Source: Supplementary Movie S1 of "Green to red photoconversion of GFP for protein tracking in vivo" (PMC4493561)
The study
The authors use a confocal microscope to irradiate common GFP variants with 405 nm laser light, both as purified protein and in plant, Drosophila and rat cells, and examine what happens to their fluorescence.

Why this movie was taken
It is the test on purified protein, with no cells present. 6xHis-tagged EGFP was made in E. coli and purified; the matching figure uses a thin (about 10 µm) layer of 30 µM EGFP, irradiated with 10 iterations of 257 ms each. The white circle marks the region given 405 nm light in bleaching mode. Top left: green channel (488 nm excitation, 505–525 nm emission). Top right: red channel (561 nm excitation, 580–670 nm emission). Bottom left: overlay of both. Bottom right: empty. There are 19 frames; the printed clock runs from 0.000 to 2.778 min, on average about 9 s per frame. It is not stated in which frames irradiation occurs. Scale bar 50 µm.

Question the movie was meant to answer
Does local 405 nm irradiation change the fluorescence of purified EGFP in either channel, and if so, where and over what time?

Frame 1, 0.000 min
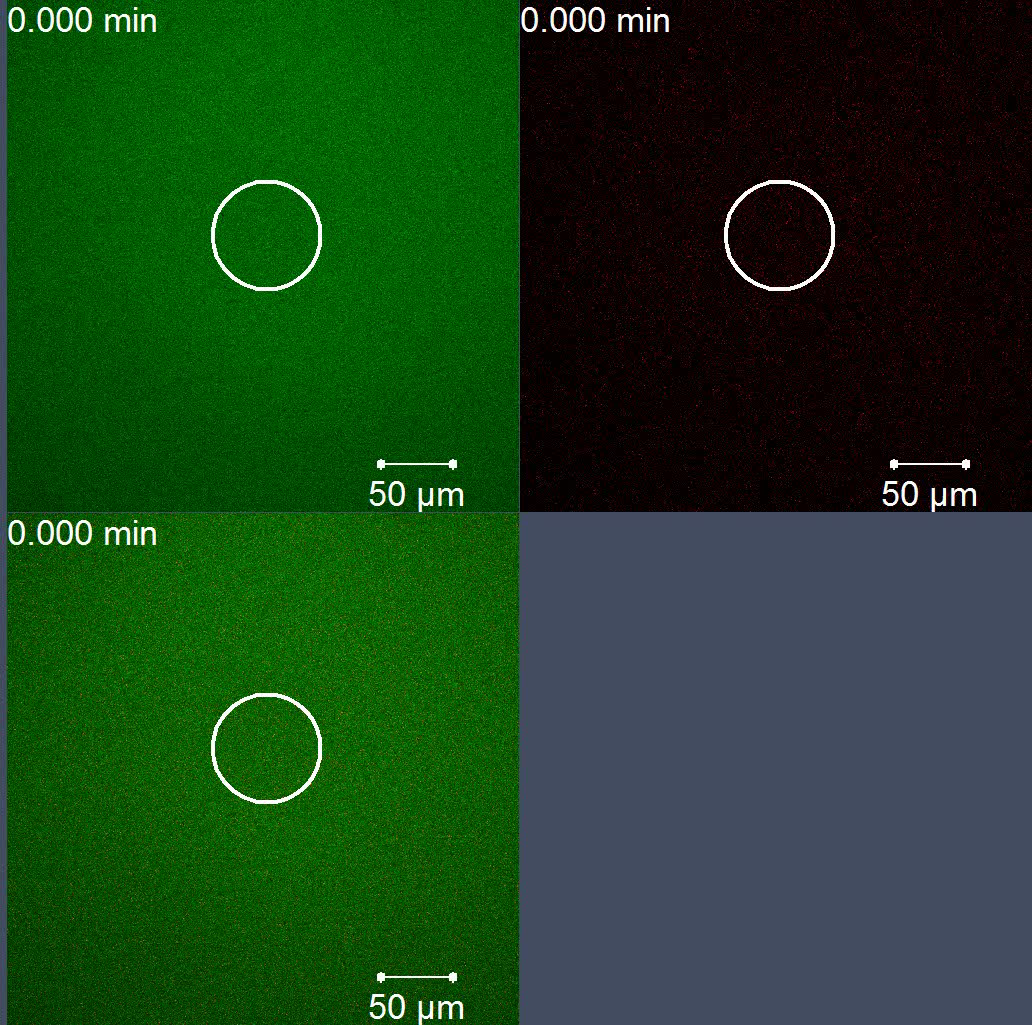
The system is a thin film of purified EGFP, with no cells to make, degrade or confine it. Each molecule is a β-barrel enclosing a chromophore formed from its own residues Thr65, Tyr66 and Gly67. In EGFP this chromophore is known to sit mostly in the anionic (phenolate) form, which absorbs near 488 nm and emits near 507 nm. A minor neutral form absorbs near 400 nm, so 405 nm light can excite it. From other work, strong illumination can bleach the chromophore, switch it to a dark state, or drive photochemistry such as Glu222 decarboxylation or oxidation to red-shifted species. The experiment asks which outcome, if any, 405 nm light produces in the protein alone.

At present the EGFP appears to be in its ordinary state. It fluoresces throughout the film in the 505–525 nm channel, and molecules inside the circle look no different from those outside; the gentle dimming toward the edges probably reflects uneven illumination or film thickness. With 561 nm excitation there is only a faint, grainy signal that dims toward the edges in much the same way. It is therefore probably a weak spill-over from ordinary EGFP rather than a separate red-emitting population, and nothing marks out the circle. The circle is about 75 µm wide. Freely dissolved EGFP should diffuse across it within seconds to tens of seconds, so how far altered molecules mix with untreated ones will depend on how closely the scans follow each other.

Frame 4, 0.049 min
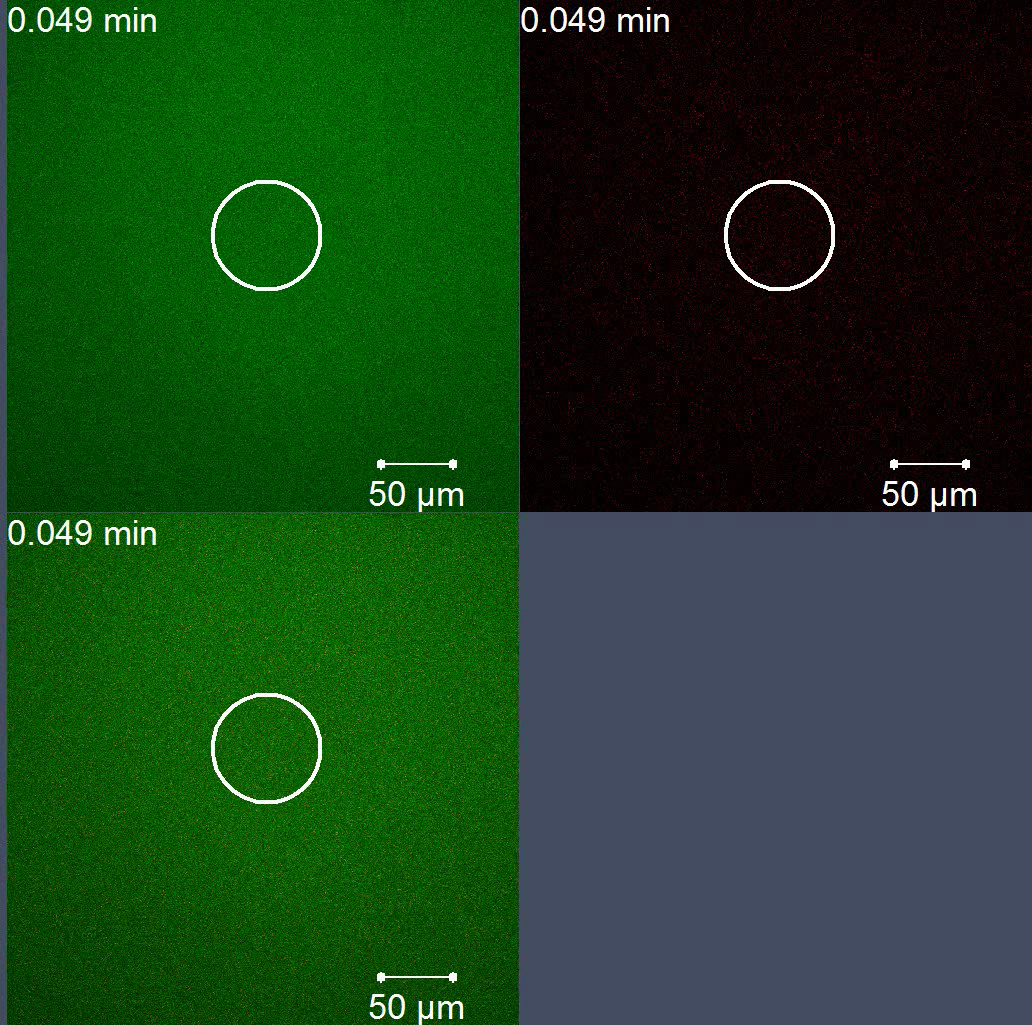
The EGFP did not visibly change over these roughly 3 s. It stays uniformly fluorescent in the 505–525 nm channel inside and outside the circle, and the faint 561 nm-excited signal flickers slightly over the whole field with no build-up in the circle. Repeated 488 and 561 nm scanning therefore causes no obvious bleaching or red conversion on this timescale, which gives a baseline for whatever 405 nm light does.

The 405 nm treatment has probably not been given yet: ten 257 ms iterations take about 2.6 s, whereas scans here follow each other at about 1 s, too close together for the full treatment.

With free diffusion of roughly 90 µm²/s known for GFP in water, altered molecules would take about 4 s to spread over a distance like the circle's radius, so scans this frequent could catch a local change before it dispersed.

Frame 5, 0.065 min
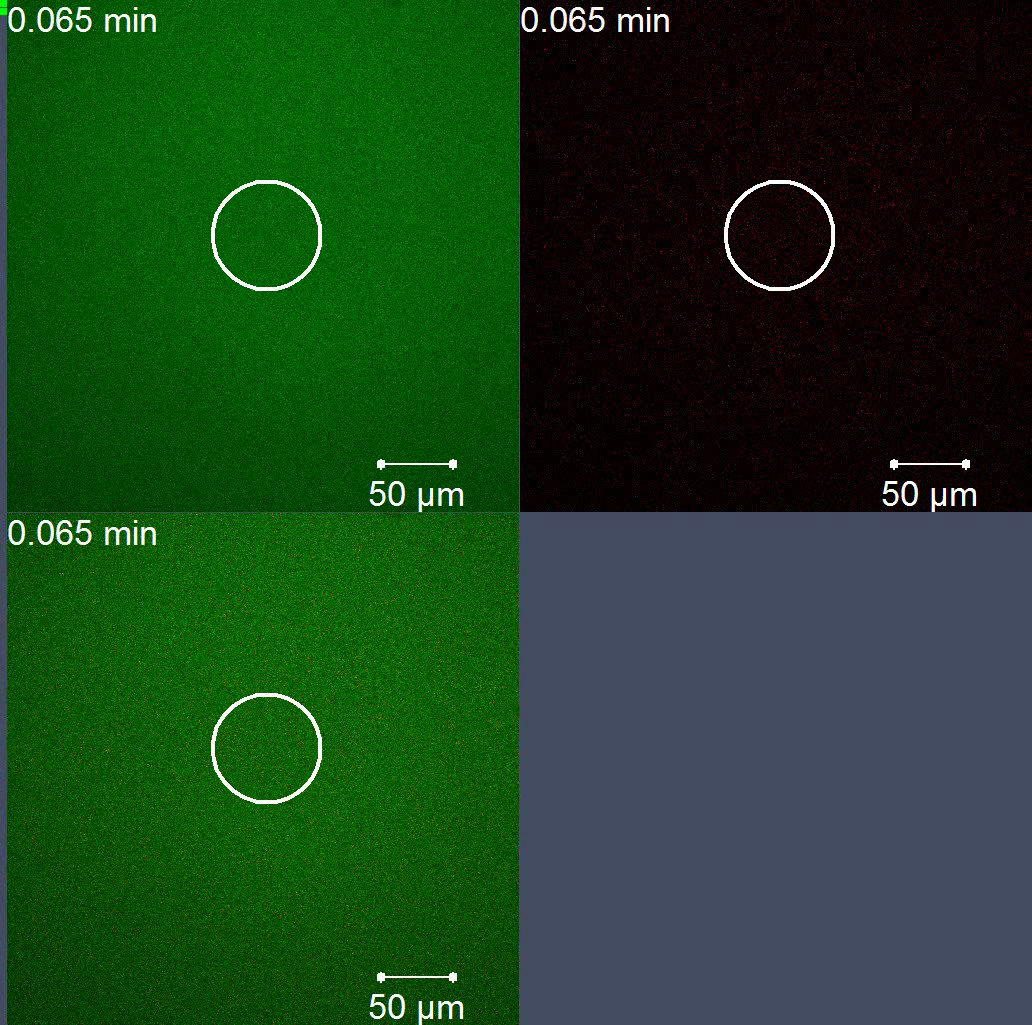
The EGFP did not visibly change over this further second or so. It still fluoresces evenly across the circle's boundary in the 505–525 nm channel, and the faint signal excited at 561 nm shows differences no larger than the scan-to-scan flicker. There is therefore no sign yet of bleached, dark or red-emitting molecules gathering in the circle, and the chromophores are probably still in their ordinary, mainly anionic state.

Even fluorescence cannot show that the molecules are still, because diffusion would swap identical proteins across the boundary unseen; only a local change in their fluorescence would reveal that movement. The interval is again too short for the full 405 nm treatment, so this scan extends the baseline. A small event mark appears beside the clock here for the first time. In two plant-cell movies from the same study, the same mark sits on the last scan before each timed 405 nm dose, so the first dose to this film probably follows directly after this scan.

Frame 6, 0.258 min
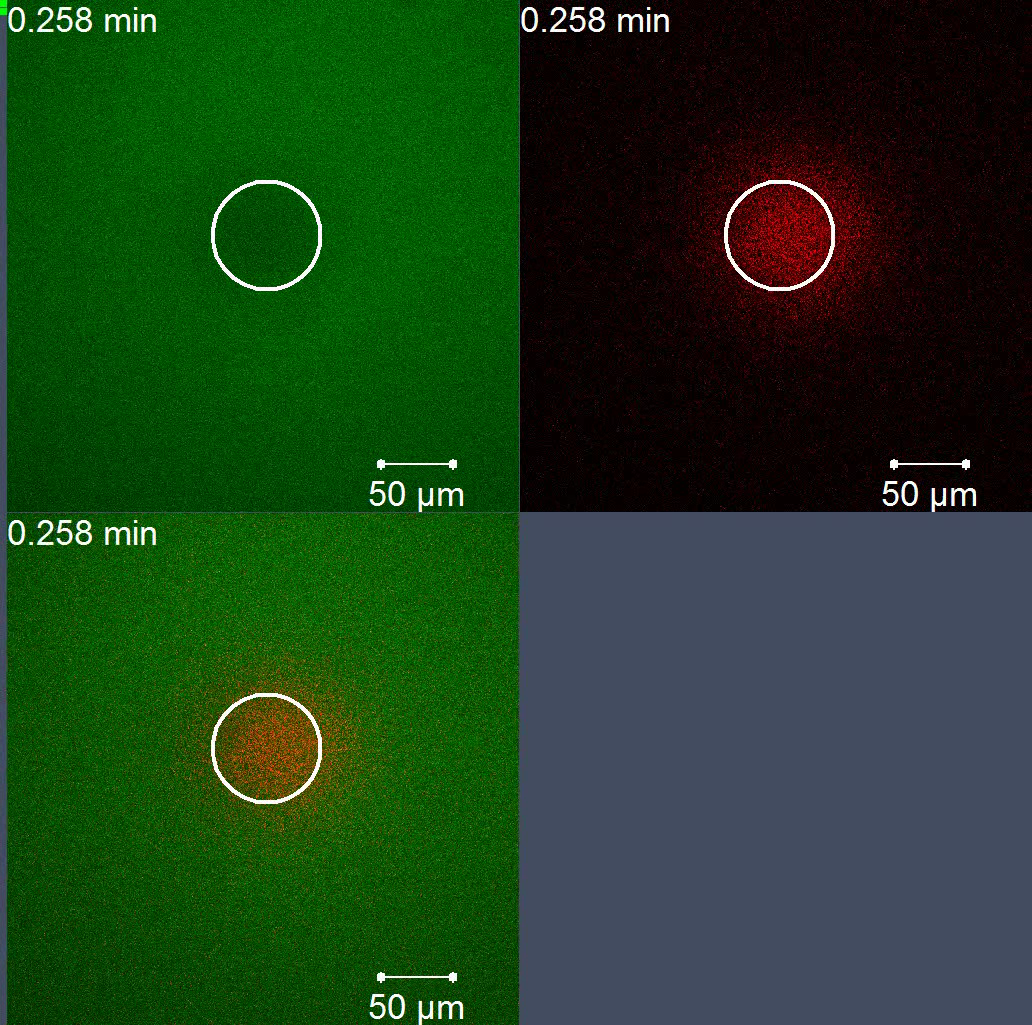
Some EGFP has turned into a red-emitting form that 561 nm light can excite. A 405 nm dose almost certainly fell within this gap of about 12 s, long enough for the full 2.6 s treatment and opened by an event mark on the scan before it. The new signal is strongest in the circle, where 505–525 nm fluorescence has dimmed by about a quarter at the centre. Bleed-through from ordinary EGFP would have fallen with it, so these are probably altered chromophores, with others perhaps bleached or dark. No cellular factor is needed, since only purified protein is present. Oxidation to a red-shifted chromophore is one candidate; in other work oxidised EGFP absorbs near 575 nm and emits near 607 nm (PMC7405548), which would suit this channel. These images cannot identify the chemistry.

Red-emitting molecules also form a halo fading out tens of micrometres beyond the circle, as expected if they diffuse out while untreated EGFP enters and partly refills the dimmed area. The whole film also dims by a few per cent, even at the field corners, which is too far for diffusion in 12 s; scattered 405 nm light or a small change in readout could explain that.

The halo is centred about 10 µm to one side of the circle and the dip in ordinary EGFP about 10 µm to the opposite side. A slow flow would have carried both the same way, so the cause of this offset is unclear.

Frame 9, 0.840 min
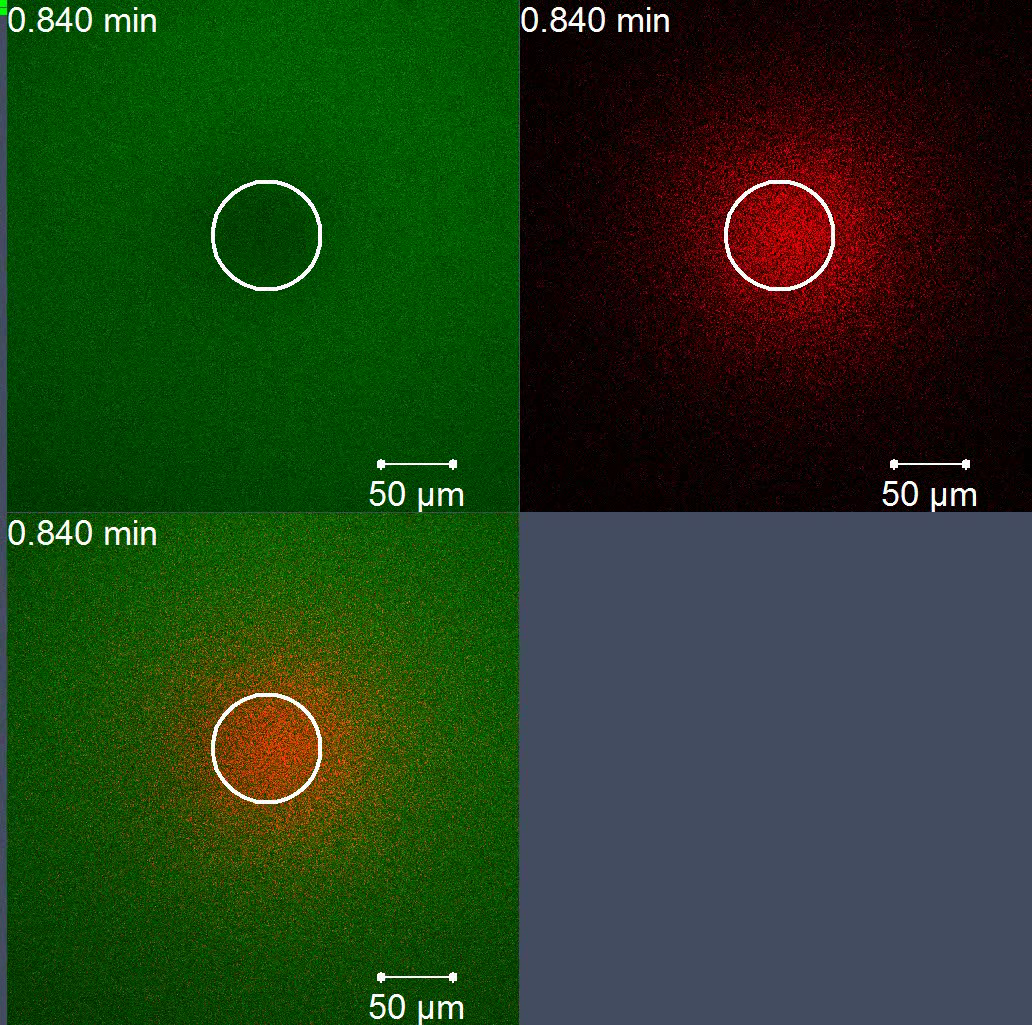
More red-emitting EGFP is being made even as earlier product spreads away. Over these 35 s, the signal excited at 561 nm rises step by step, by about 40% at the centre of the circle, and in a halo that now reaches roughly 100 µm from its centre. Diffusion only redistributes molecules, so a single pulse of freely diffusing product should have faded sharply in the circle by now.

Scans are now about 12 s apart, leaving room for a fresh 405 nm dose before each one, and each scan carries the event mark that precedes a dose in the study's plant-cell movies. Repeated conversion of EGFP, including molecules newly diffused in, is therefore the likeliest explanation. Slow dark reactions of photoproducts are known for EGFP under low-oxygen conditions (PMC7405548), but maturation after one dose is not needed to explain this rise.

The 505–525 nm signal falls further, from about a quarter to about a third below its starting level at the centre, and the dip broadens around the circle. Untreated EGFP probably keeps resupplying it, while converted, bleached or dark molecules move out, but resupply does not make up the whole loss.

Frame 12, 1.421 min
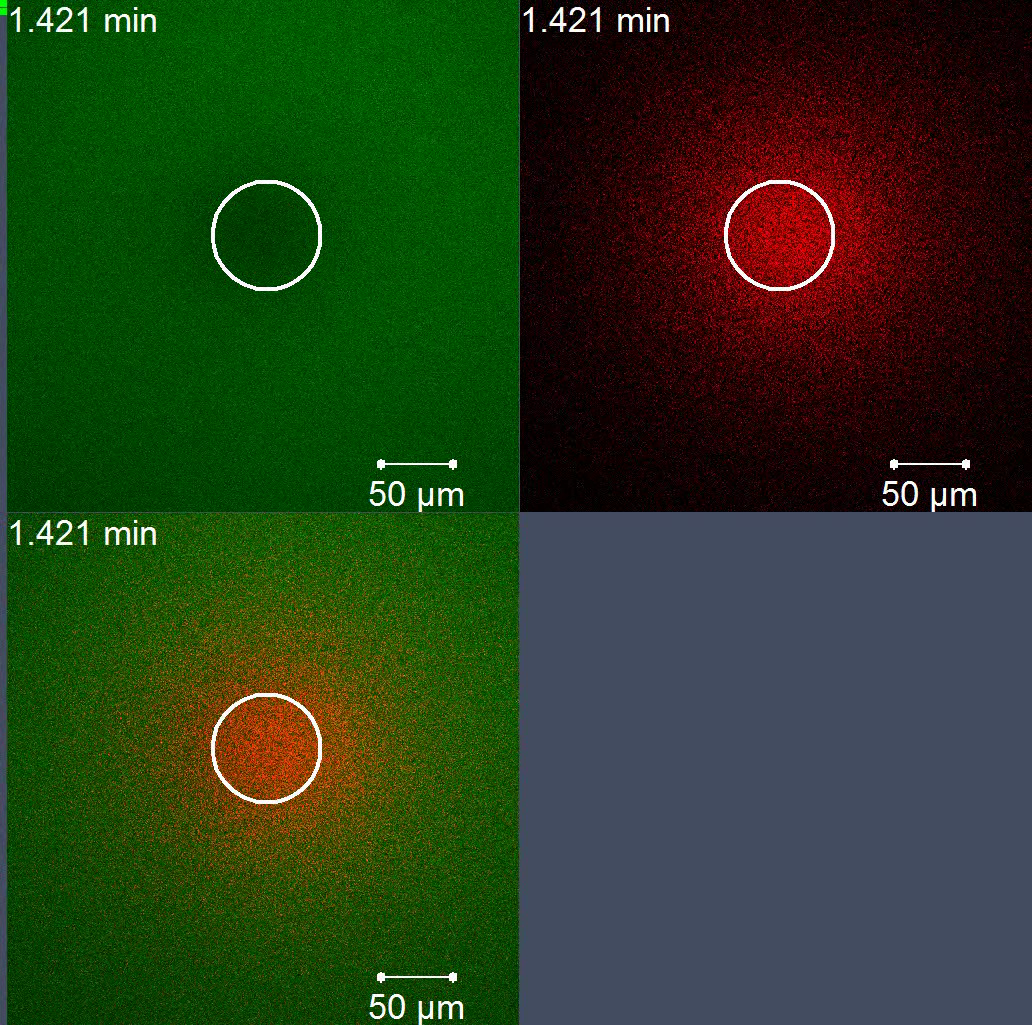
Red-emitting EGFP is still accumulating in the film, but inside the circle loss now nearly offsets production. Over these 35 s, the signal excited at 561 nm rises by only a few per cent inside the circle and has been almost level for the last two or three scans, while the halo near 100 µm from the centre strengthens by more than half and extends further out. Freely diffusing EGFP should spread about this far within the minute or so since red emission first appeared. The larger relative gain outside also argues that the halo is mainly migrating protein rather than scattered 405 nm light.

The red form therefore probably survives for tens of seconds, long enough to travel that far. The peak staying at the circle weakens slow maturation after one dose as an explanation, because a freely diffusing precursor would have spread out too. Repeated conversion fits better, and every scan here carries the event mark that goes with a dose.

The 505–525 nm signal in the circle sinks to nearly 40% below its starting level. Repeated losses like the first, about a quarter each time, would have left far less, so incoming untreated EGFP still replaces most of what is converted, bleached or switched dark.

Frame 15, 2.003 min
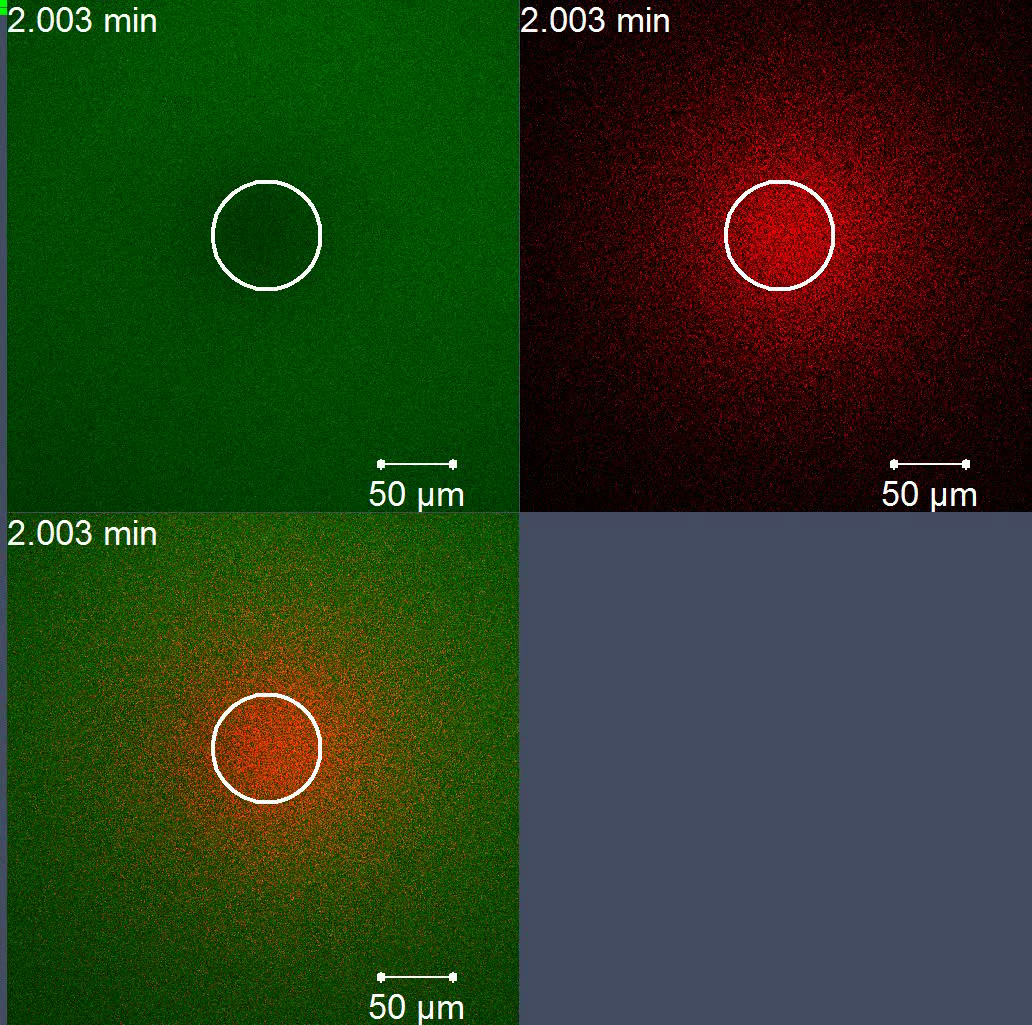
The red-emitting EGFP is now close to a balance between production in the circle and loss from it. Over these 35 s, the signal excited at 561 nm barely rises inside the circle, by little more than the scan-to-scan flicker. The surrounding halo keeps filling in, by about a fifth near 100 µm from the centre, and fades gradually toward the field edges.

This is roughly what a repeated local source in a thin film should give. Molecules escape mainly sideways, so the peak climbs ever more slowly while the halo widens. Diffusion alone, however, should still let the peak creep upward, so something else probably helps to flatten it. One candidate is bleaching or decay of the red form.

Another is partial depletion of the starting material. The 505–525 nm signal at the circle centre is now about 40% below its starting level, so each dose probably finds fewer ordinary chromophores to convert. The whole film also dims slightly in this interval, partly in one step between scans that probably reflects readout; relative to its surroundings, the dip hardly changes, which suggests that fresh protein keeps arriving. The persistent peak also implies that conversion is continuing, since without new product diffusion should have flattened it noticeably.

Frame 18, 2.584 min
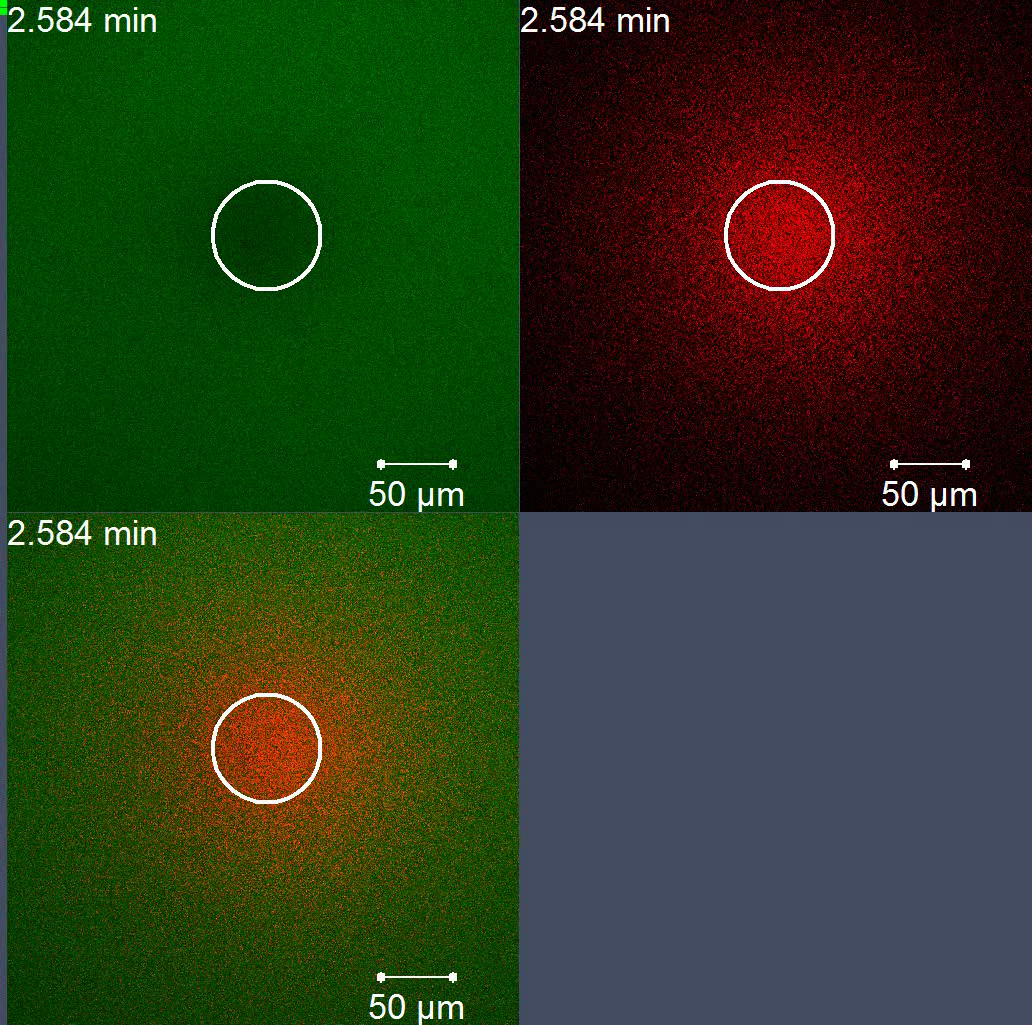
The red-emitting EGFP stays near its balance between production and escape. Over these 35 s, the signal excited at 561 nm inside the circle changes no more than it flickers between scans, while the surrounding halo fills in by roughly another tenth about 100 µm out and somewhat more farther away. Red form is thus still accumulating in the film as a whole. Without new product, a freely diffusing population should have flattened visibly in this time, so the lasting peak again points to repeated conversion in the circle, with untreated EGFP still diffusing in. The 505–525 nm dip keeps its depth relative to its surroundings, although the film as a whole dims a little further.

The red signal is still centred about 10 µm to one side of the circle, and the dip about 10 µm to the other. Flow would carry converted and depleted protein the same way and push them farther with time, so it is unlikely. Fixed unevenness in illumination, detection or film thickness is not enough either, because the dip stays offset when judged against the film's own starting brightness, and the red offset hardly grows as the halo widens. The cause is unresolved, and the balance itself could still include some bleaching or decay of the red form.

